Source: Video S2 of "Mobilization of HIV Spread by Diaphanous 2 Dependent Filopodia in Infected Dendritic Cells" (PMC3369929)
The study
The authors use live and fixed imaging of human dendritic cells (DCs), grown from blood monocytes with IL-4 and GM-CSF, to study how newly made HIV passes from infected DCs to CD4 T cells, and what the DC surface and its actin-based extensions do in this.

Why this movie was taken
It is an uninfected control. The DCs carry no virus and are cultured alone, without CD4 T cells, so that the surface of an untreated DC can be compared with that of infected DCs and of DCs mixed with T cells. Only transmitted light (DIC) was recorded, so it is a single grey panel with no fluorescent marker. Live imaging used a 60x oil lens and one focal plane. The stated duration is 1 minute; there is no printed clock, and the 91 frames would then be about 0.7 s apart (calculated, not stated). Scale bar 10 µm, bottom left.

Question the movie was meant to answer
What membrane protrusions, if any, does an uninfected DC have when no T cells are present, where on the cell are they, and what are their size and movement?

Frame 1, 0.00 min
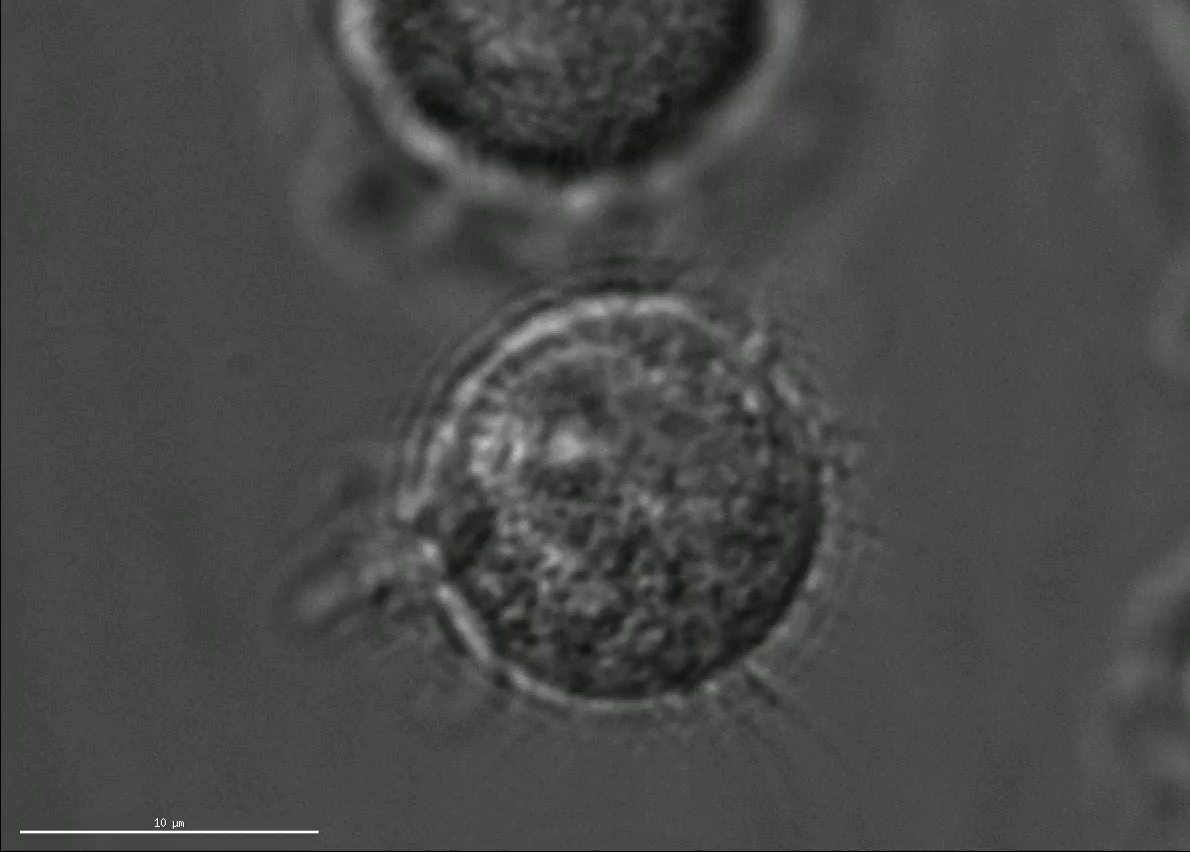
This is an immature-type dendritic cell, grown from a blood monocyte, whose work is to sample its surroundings and present antigen to T cells. Its surface is shaped by cortical actin. In DCs generally, Arp2/3-branched networks push out sheet-like veils and ruffles, while formin-bundled filaments support thin filopodia. Both turn over in seconds to minutes, so a one-minute recording can catch them moving. With neither virus nor T cells present, the movie asks what this machinery does by itself, as the baseline for infected DCs and for DCs meeting T cells.

The central cell is rounded, about 14 µm across, and its cytoplasm is packed with granules, probably vesicles and other organelles, so it is neither spread nor obviously polarised. Its membrane is not bare. Fine, hair-like projections, a few micrometres long at most, radiate from the lower and right-hand margins, and are most likely filopodia. On the opposite flank a broader projection reaches roughly 4–5 µm outward and looks more like a folded veil or a cluster of processes. It lies partly out of focus, so its shape and full length are uncertain. Elsewhere the edge looks smoother, though one focal plane would miss protrusions above or below. Movement cannot be judged yet.

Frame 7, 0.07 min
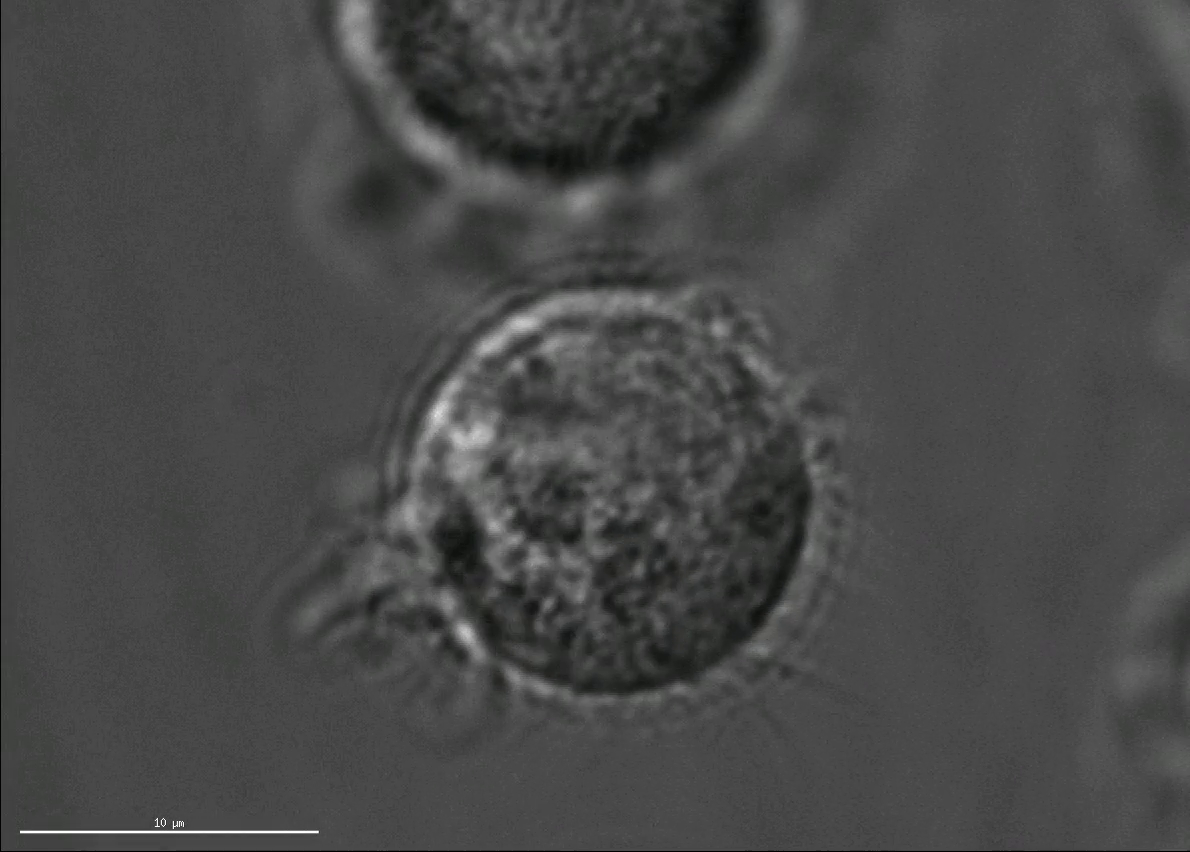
The dendritic cell is probably turning or rolling slightly as a unit, carrying its protrusions with it. Over about 4 s, a knob on its upper right margin, the base of the lower-right filopodia and the dark inclusion near the left flank all shift the same way round the cell, by roughly 5–10°, while the neighbouring cell stays put and keeps its focus. That argues against a stage or focus shift. Loose attachment with a passive push from the medium could explain it, as could uneven cortical contraction. Individual granules also change their pattern, but rolling through one focal plane would do that too.

The broad left-hand process keeps its reach of about 5 µm, but more curved folds now show along its lower side, supporting a veil-like cluster. These may be actin-driven ruffling or folds rotating into focus. The upper right margin shows short, irregular folds, while the lower-right filopodia appear fainter, which need not mean retraction.

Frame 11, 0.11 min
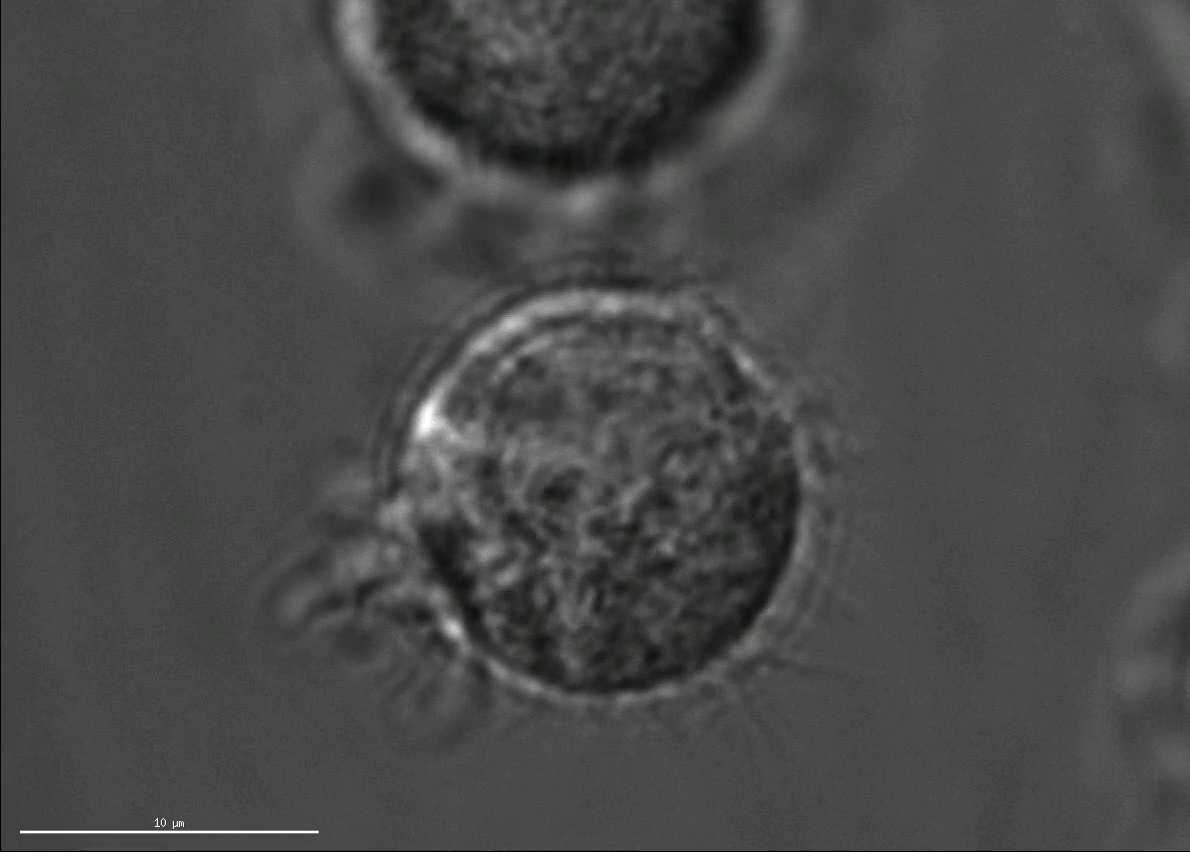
The dendritic cell keeps rolling on its loose attachment, and the roll now seems to have a component out of the focal plane. Over about 2.5 s its outline moves only about 0.3–0.4 µm toward the broad process, but a bright patch in the cytoplasm travels over 1 µm the same way and ends against the margin. The dark inclusion nearby narrows along the edge, as it would when carried around a curved side. The neighbouring cell still does not move. Organelle transport could shift individual structures, but rolling better explains their shared direction, so the earlier in-plane rotation was probably only part of the motion.

The knob on the upper right margin flattens from view, which could be retraction but is probably the same roll. The broad process moves with the cell and keeps its reach, with no clear extension or retraction. Fine filopodia still fringe the right and lower margins; several look more distinct, probably through a change in focus rather than new growth.

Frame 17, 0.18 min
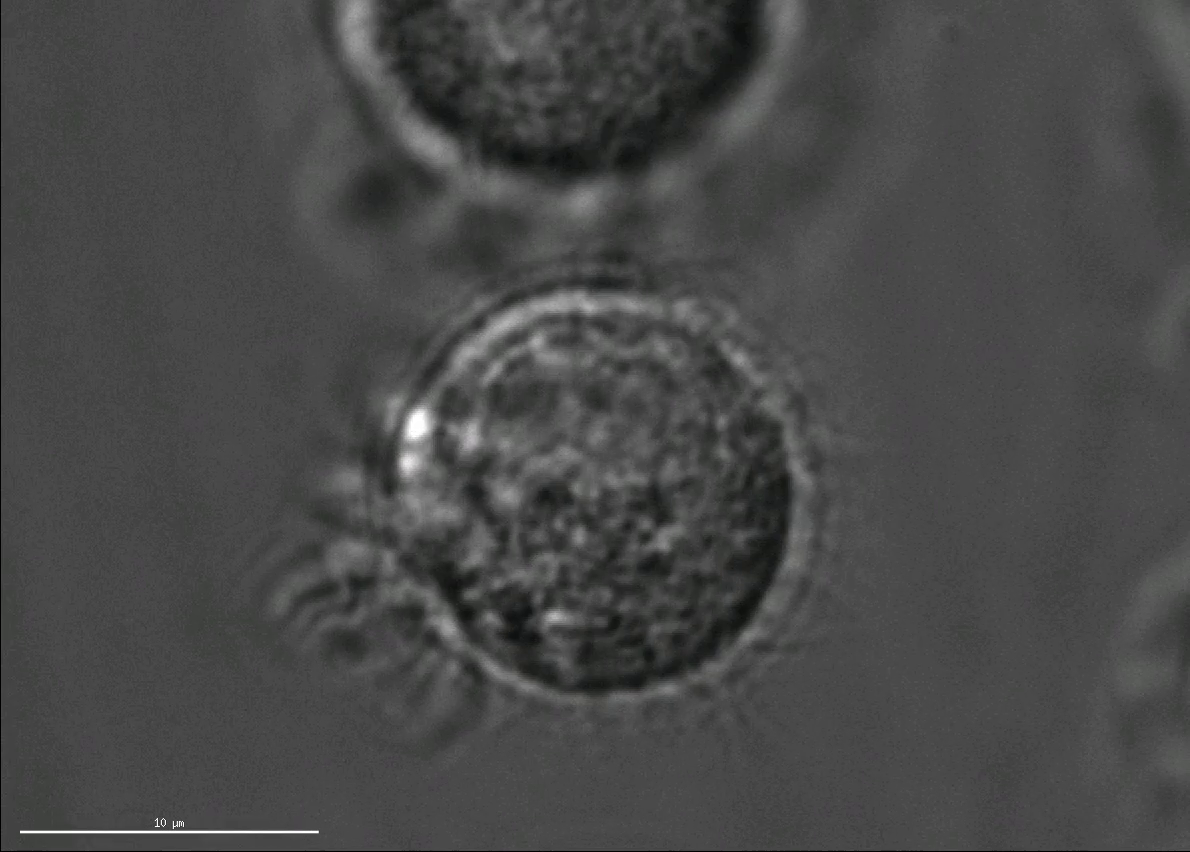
The dendritic cell keeps rolling, and the roll is bringing a different slice of its interior into the focal plane. Over about 4 s the coarse granules retreat to the lower half, while a smoother area bounded by curved lines becomes clearer above. It is probably the off-centre nucleus, with its darker round bodies possibly nucleoli, but without a DNA marker this is a guess. The dark inclusion beside the broad process breaks up from view, and the bright patch at the margin becomes two spots, as if a structure were turning edge-on. Active organelle movement may add to this reshuffling.

The cell body itself moves in steps: its outline holds still for about 3 s, then shifts roughly 0.3–0.4 µm toward the broad process. This fits loose attachment better than steady crawling.

The broad process keeps its reach while its curved folds sharpen, so ruffling and refocusing remain hard to separate. Short filopodia still fringe the right and lower margins, with no clear growth or loss.

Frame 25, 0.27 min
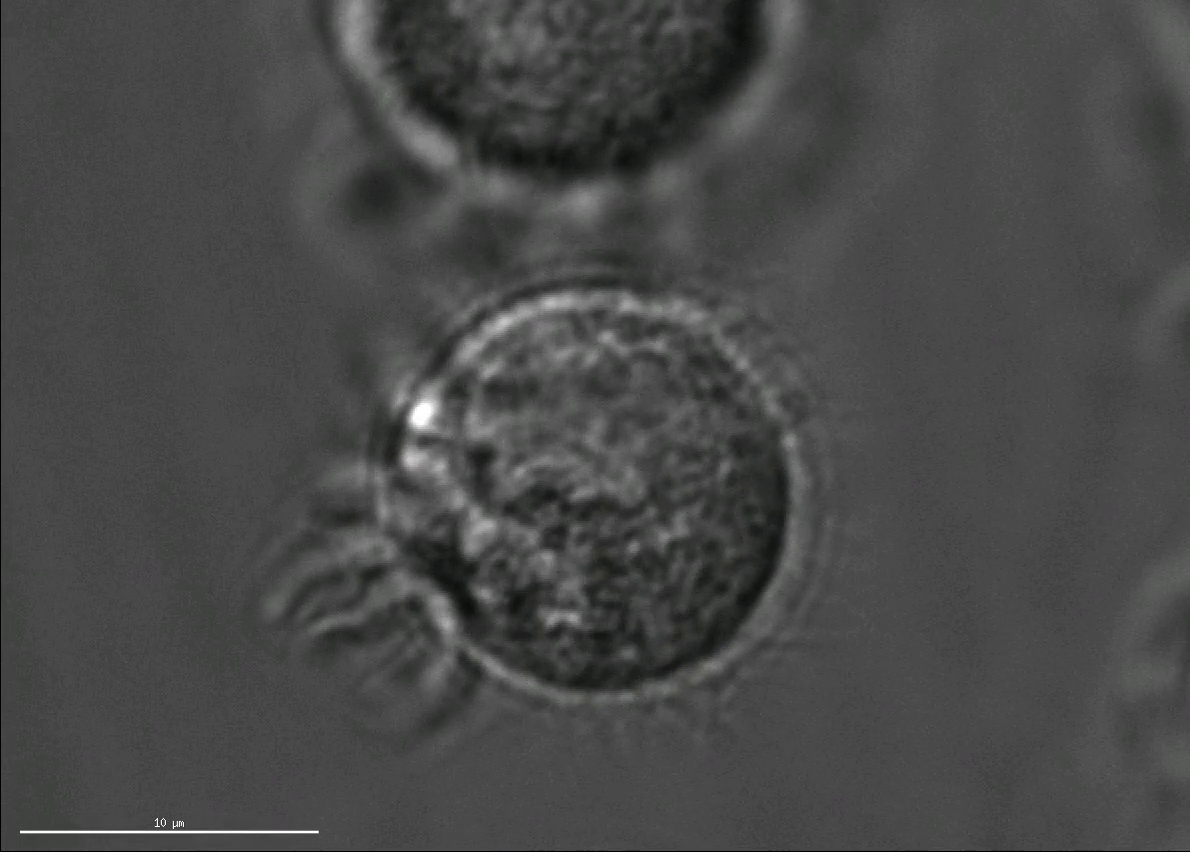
The dendritic cell's roll has largely slowed, and the change is now concentrated on the flank carrying the broad process. Over about 5 s the outline shifts by no more than about 0.2 µm, and a bright, curved granule cluster near the lower margin stays almost in place. Just above the process, a granule-poor strip of cytoplasm becomes clearly outlined at the margin, while the membrane at the process's base appears as a sharper inward fold. Local actin remodelling could reshape this edge, but a small residual tilt could reveal the same contours.

The broad process reaches about 5–6 µm, and its folds now read as several roughly parallel ridges running outward from the base. That strengthens the case for a pleated veil or ruffle, although closely packed processes remain possible. A short, fine fringe also becomes clearer at the upper right margin, while the filopodia below persist without measurable growth.

The smooth area's lower border sharpens into a wavy line, still compatible with a nucleus.

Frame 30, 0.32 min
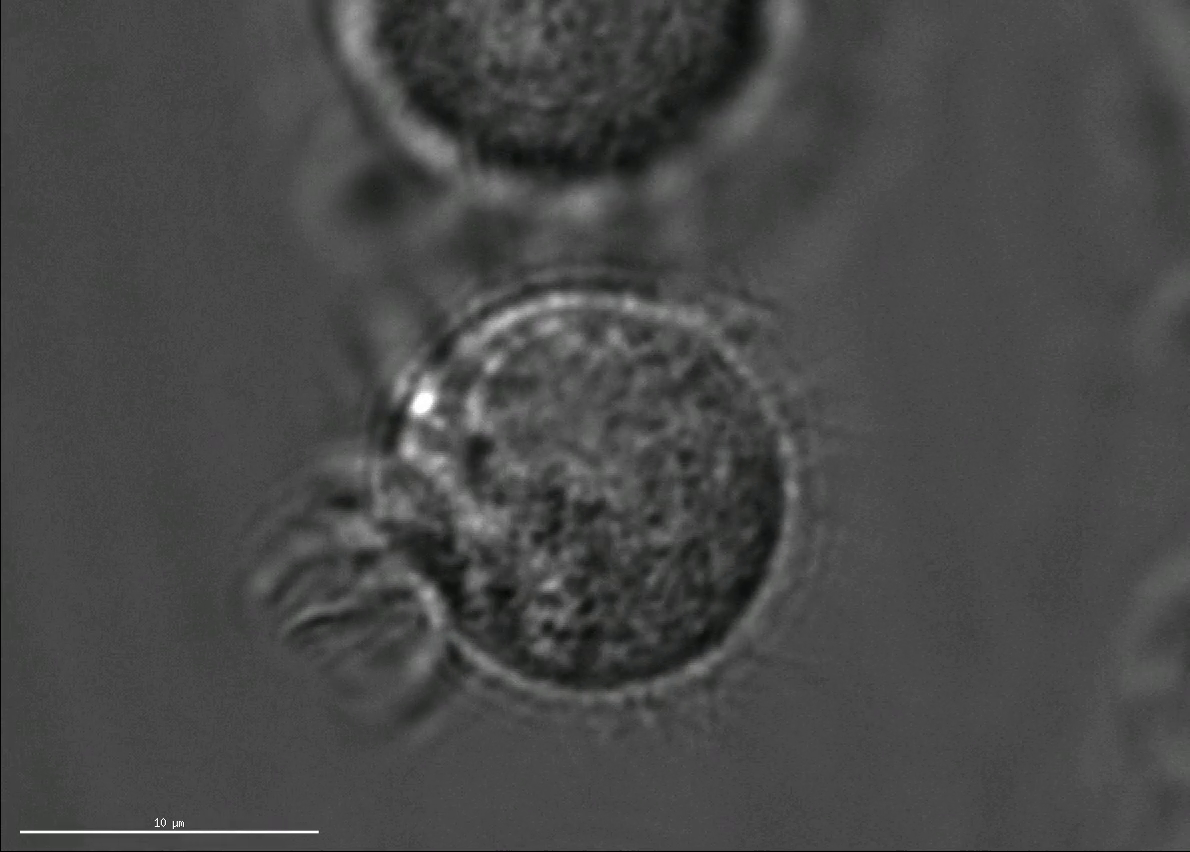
The dendritic cell is still turning slowly, mostly in place. Over about 3 s its outline shifts only about 0.2 µm, yet the bright spot at the left margin, the dark body beside it and the fold at the broad process's base all shift about 0.3–0.4 µm the same way round, a turn of a few degrees. The curved granule cluster near the lower margin gradually breaks up and the smooth area's wavy lower border fades, while its left border sharpens. Continued tilt explains this best, though organelle movement may contribute.

The broad process turns with the cell and keeps its reach of about 5–6 µm. Its ridges now lie within a more continuous, rounded outer edge, favouring a pleated veil over separate filopodia. Slight flexing of its actin-supported folds is possible but not separable from the turn. A second process is coming into view higher on the same flank, beside the bright spot, as a blurred shaft roughly 3 µm long. It is probably being tilted toward the focal plane, though growth is possible.

Short folds become clearer at the upper right margin, either returning to focus or newly ruffling. The fine filopodia persist without measurable growth.

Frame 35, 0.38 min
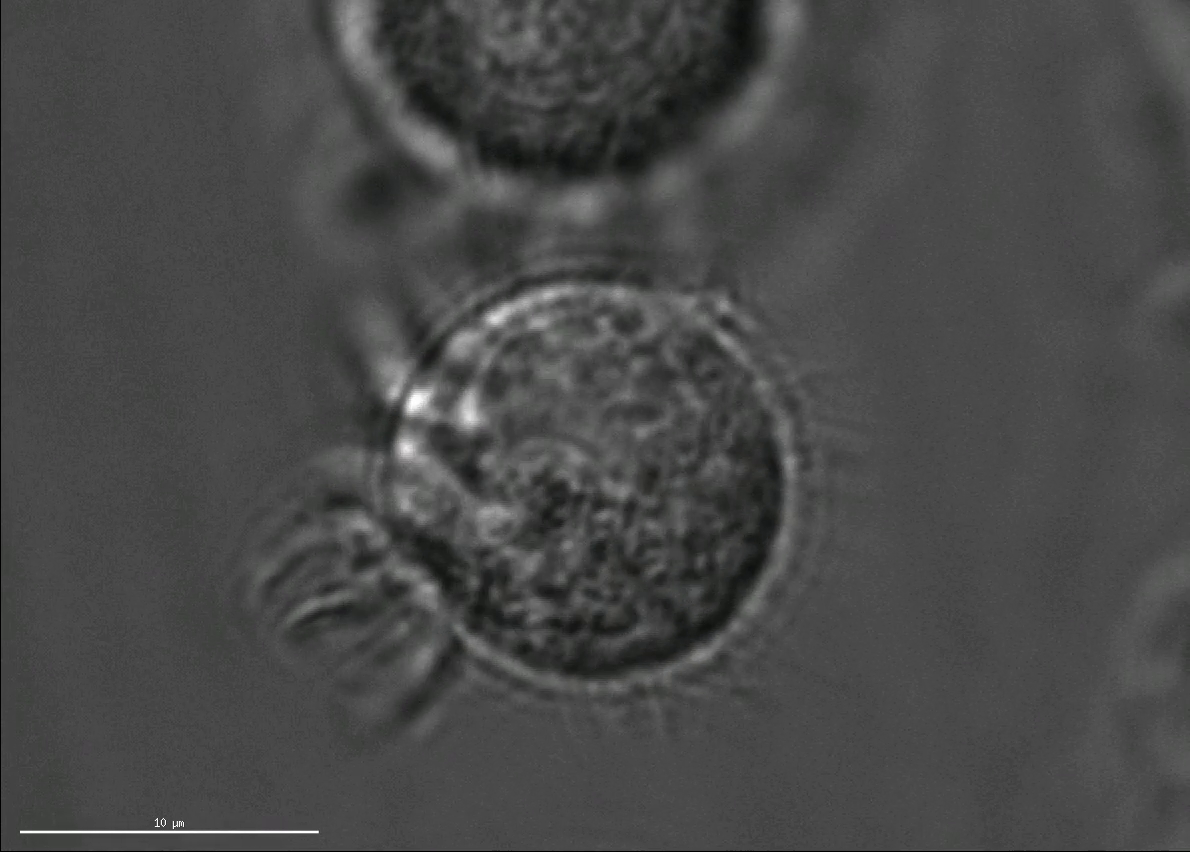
The dendritic cell now shows more of its filopodial coat, most likely because a different level of its surface has come into focus rather than because new filopodia grew. Over about 4 s, fine straight hairs sharpen together along the right and lower margins, reaching roughly 2–3 µm and 1.5–2 µm. Simultaneous growth at such separate sites is less likely. The neighbouring cell also gains fine streaks near its lower edge, so a small focus drift probably adds to the roll. Earlier notes relied on that cell's unchanged focus, which no longer holds here.

The cell's outline shifts only about 0.3 µm, away from its lower margin, while its interior changes more: fine arcs and a small ring, possibly a vesicle, appear near the smooth area's lower border, most clearly at the end. The broad process keeps its reach and ridges, with a sharper fold along its lower side. Small folds at the upper right margin also sharpen; active ruffling there remains possible.

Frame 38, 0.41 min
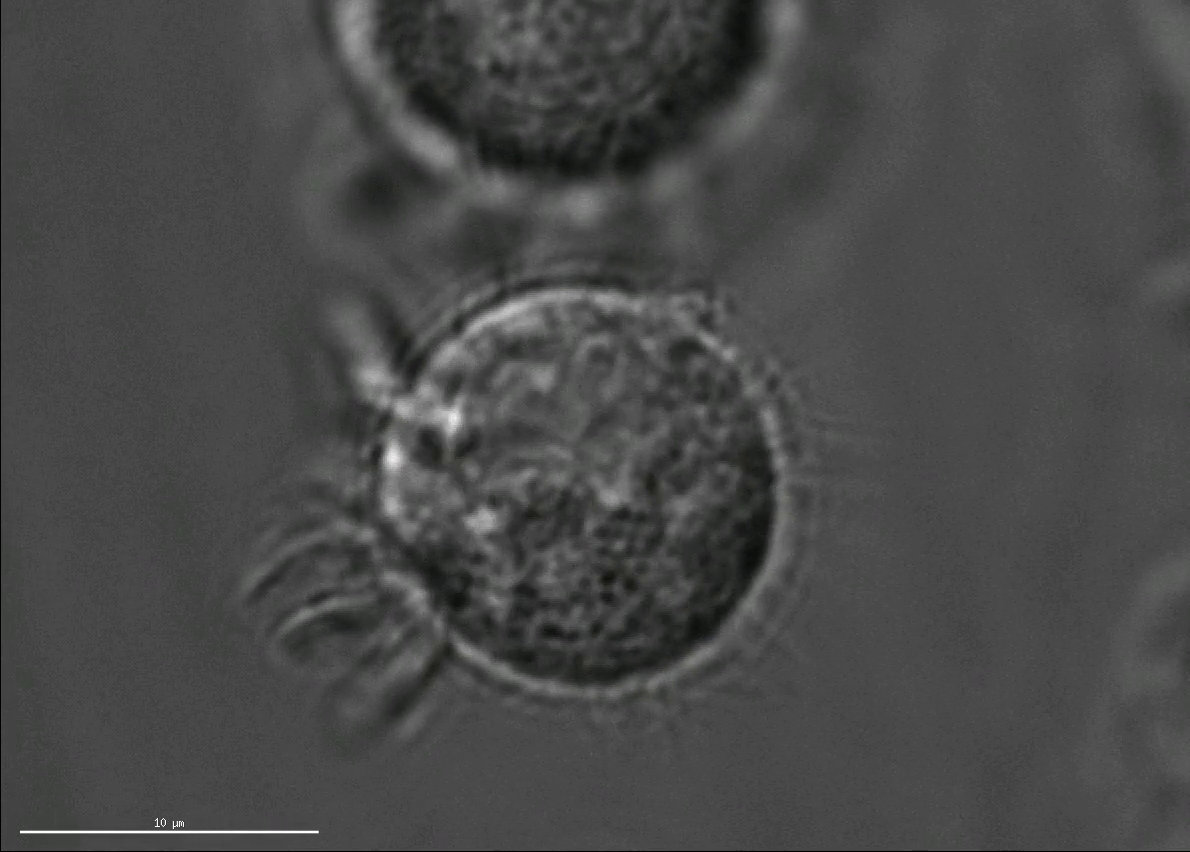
The dendritic cell takes another small step toward the broad process while still rolling, which again fits loose attachment. Its outline shifts about 0.3–0.4 µm in roughly 2 s, mostly in the middle of the interval, while the neighbouring cell stays put. The inner bright spot near the left margin and the dark body beside it travel farther, about 0.7–1 µm toward that margin, and new curved contours appear in the smooth area. Tilt explains these changes together, although organelles may also be moving.

The roll probably also clarifies the second process just above the bright spots. Its blurred shaft reaches roughly 3–4 µm and now joins the margin at a distinct base, so this flank carries at least two large protrusions.

The broad process moves with the cell, keeping its reach and ridges. Small folds at the upper right margin stand out more, perhaps ruffling. Right-hand filopodia still reach about 3 µm, whereas the lower ones fade, probably out of focus.

